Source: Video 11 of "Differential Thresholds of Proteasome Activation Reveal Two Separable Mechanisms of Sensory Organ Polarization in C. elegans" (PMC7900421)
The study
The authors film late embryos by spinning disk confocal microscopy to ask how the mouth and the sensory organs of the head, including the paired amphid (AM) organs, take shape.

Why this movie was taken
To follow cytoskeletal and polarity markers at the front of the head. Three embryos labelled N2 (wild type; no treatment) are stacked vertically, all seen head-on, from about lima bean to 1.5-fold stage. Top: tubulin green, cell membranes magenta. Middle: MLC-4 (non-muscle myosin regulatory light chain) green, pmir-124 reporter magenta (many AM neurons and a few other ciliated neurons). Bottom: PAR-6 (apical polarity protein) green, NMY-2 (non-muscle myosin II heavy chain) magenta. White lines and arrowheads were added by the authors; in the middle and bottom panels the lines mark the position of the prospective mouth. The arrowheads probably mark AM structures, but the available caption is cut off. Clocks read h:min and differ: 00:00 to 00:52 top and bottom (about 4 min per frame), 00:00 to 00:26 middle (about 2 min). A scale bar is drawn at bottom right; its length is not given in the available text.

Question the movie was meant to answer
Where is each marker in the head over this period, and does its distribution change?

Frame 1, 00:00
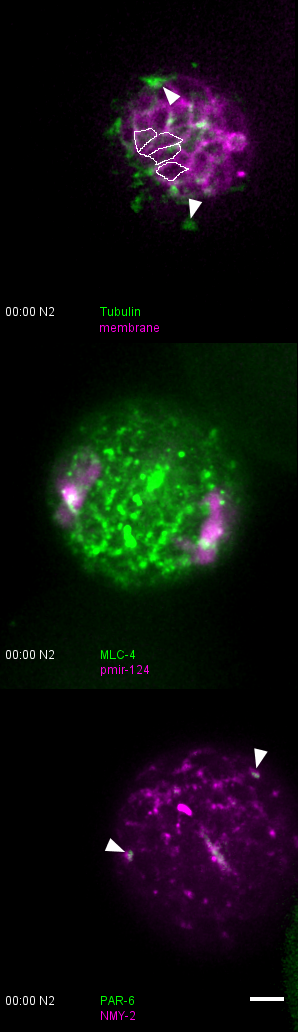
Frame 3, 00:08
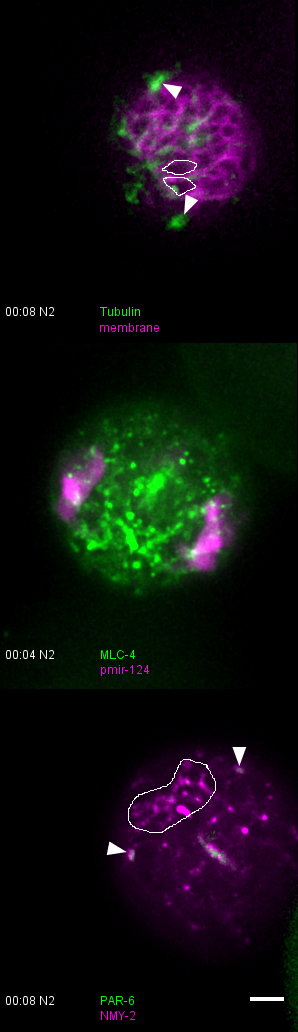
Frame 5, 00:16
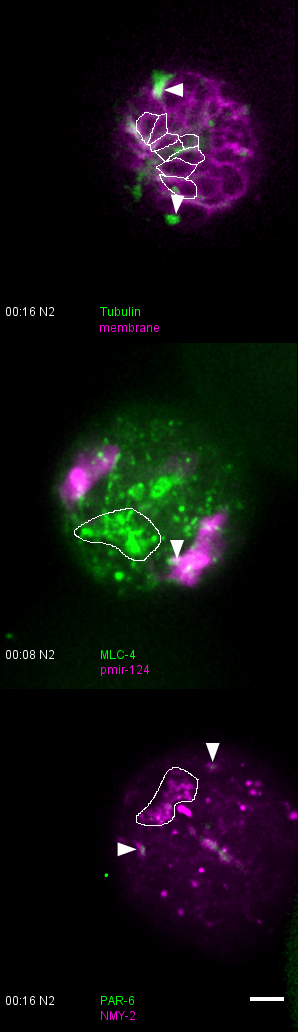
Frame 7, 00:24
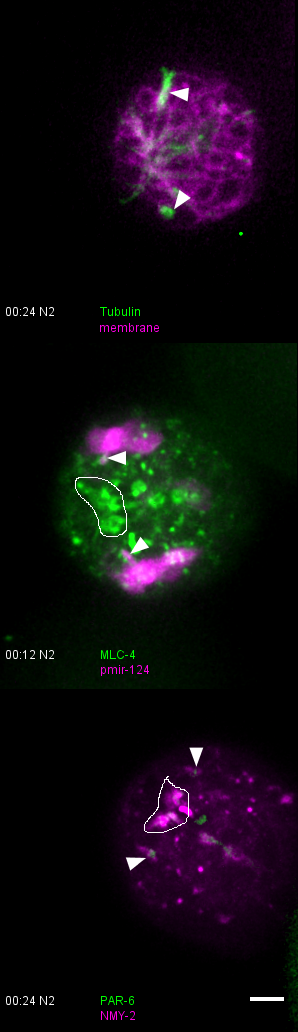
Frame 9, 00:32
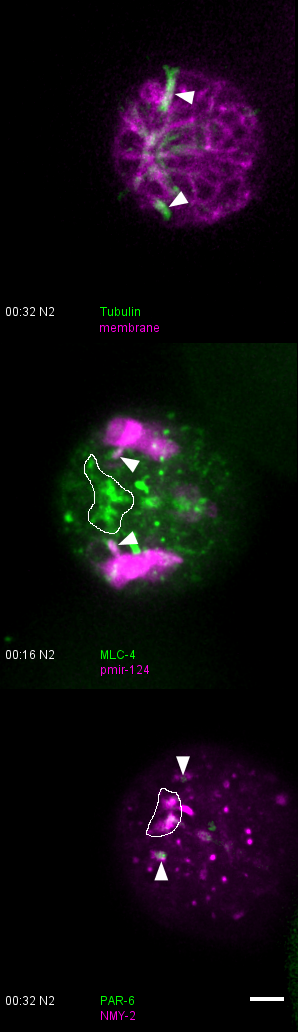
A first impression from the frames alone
Myosin foci compact at the prospective mouth before PAR-6 becomes visible there. Seen: NMY-2 foci already occupy the field at 00:08 and the outlined area shrinks by 00:16, when only faint PAR-6 flecks appear. PAR-6 rises steeply by 00:24 to 00:32. Known: in many epithelia PAR polarity precedes or directs apical myosin. Inference: here a contractile field may gather apical ends before a polarized mouth epithelium is recognizable, or PAR-6-bearing tips of other sense organs may arrive later. The order is uncertain because weak PAR-6 could sit below the display threshold.

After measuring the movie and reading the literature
Myosin seems to precede PAR-6 at worm mouth
In one worm embryo myosin spots fill the future mouth field before the polarity protein PAR-6 shows up strongly, but the authors already say so, and a few PAR-6 spots are there from the first frame, so whether myosin really comes first cannot be settled from these films.

What could not be tested comes first. Only 1 embryo here shows both NMY-2 and PAR-6; none of 5 other movies opened does. There are no raw stacks and no perturbation, so the order and its cause stay open.

As the worm head closes, cells at its front form apical tips that draw together where the mouth will open. In this embryo the field the authors drawn around the mouth shrinks from 3529 to 963 pixels between 00:08 and 00:28, mean NMY-2 inside rises from 81 to 142, and mean PAR-6 from 0.8 to 18. Displayed PAR-6 sums rise about 7-fold by the end, while NMY-2 above background falls by about a third: myosin is crowded rather than added. So the visible sequence is real.

It is not true that PAR-6 first appears at 00:16. PAR-6 puncta lie in the field in frames 1 to 4, beating every shifted control outline in 4 of 4 frames, though narrowly in frame 4. At frame 1 they are few, 2 clear ones, on NMY-2 foci.

How much of the lag is biology? The movie clips most PAR-6 signal to zero and compares transgenic mCherry::PAR-6 with endogenous NMY-2::GFP. In 2 of 2 head-on PAR-6::GFP embryos, foci are spread over the head before they gather, and Figures 1A and 2B show the same. At similar amphid-pore spacing, Video 1 has 23-25 foci and this embryo 4-6 faint ones, with different tilt and counting. I then imposed a floor on the GFP films. In Video 1 it turned a falling PAR-6 sum into a 5-fold rise; in Video 3 it did not. The display explanation is therefore supported in 1 of 2 embryos, and I put it at about 50%. Further evidence against it: amphid pores and pharynx are bright from frame 1, Video 1 foci do brighten, and mCherry is named as an exception to slow red maturation. Also, in a younger embryo (Video 3 top right, Figure 2A) PAR-6 foci emerge only gradually, which leaves time for an earlier myosin lead. A true lead stands at about 38%.

The source paper already reports this order, with 'seems', and shows it unquantified in Supplementary Figure S3D. Figure 8 shows NMY-2 gathering without PAR-6. What is left as new is only a caution: PAR-6 is present at some tips before the field compacts, and this film cannot tell which protein arrives first.

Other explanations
1. NMY-2 truly arrives first at nascent apical surfaces (authors, 'seems to'). For: NMY-2 foci far outnumber PAR-6 flecks at f1-f4; displayed PAR-6 sum rises 7-fold while NMY-2 excess falls; the V3 floor test does not reproduce such a rise; in the earlier-stage V3 top-right embryo and Figure 2A, PAR-6 foci are absent or faint at first and emerge over about 40 min, leaving time for a myosin lead. Against: PAR-6 puncta already at f1; dispersed foci in 2 of 2 GFP embryos before compaction. That speaks against compaction before PAR-6, not against an earlier NMY-2 lead. About 38%.
2. Later arrival of PAR-6-bearing sensilla tips in the field. For: Figures 1A and 7A show sensilla and arcade foci converging. Against: flecks inside the field brighten there. About 10%.
3. Head turning or focus. For: the head turns. Against: NMY-2 in the same region stays bright. About 2%.
Bleed-through: unlikely at f1; not cleanly testable later.

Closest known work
Nearest opened: PMC7900421 (source), same order in the same strain, stated with 'seems' and unquantified. Left as new: only the count of early PAR-6 puncta and the caution about tag and floor.
PMC6400498 (opened, passages): PAR-6 at amphid rosette and dendrite tips, also with mCherry::PAR-6; returned passages give no NMY-2/PAR-6 order.
PMC11457934 (opened, passages): red fluorophores often mature slowly in worms, but mCherry is named as an exception; weakens a maturation argument.
PMC7710025 (opened, passages): NMY-2 and CDC-42 in ventral enclosure, not the mouth.
PMC5640629 (abstract only): mouse 8-cell embryo, apical actomyosin first, then Par complex, which excludes it.
PMC13042197 (abstract only): ascidian notochord, actomyosin positions apical determinants.

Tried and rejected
Floor test: V1 reproduces a rise, V3 does not, so the floor alone is not shown to be enough. Bleed-through: rejected at f1 only. Crowding alone: rejected for displayed PAR-6 sums, not for sub-floor signal. Normalising field foci to amphid pores between movies: unusable, V1 saturates. V12 wild-type head-on: too dim. V5: viewed frames are labelled VAB-10 and pmir-124, no test.

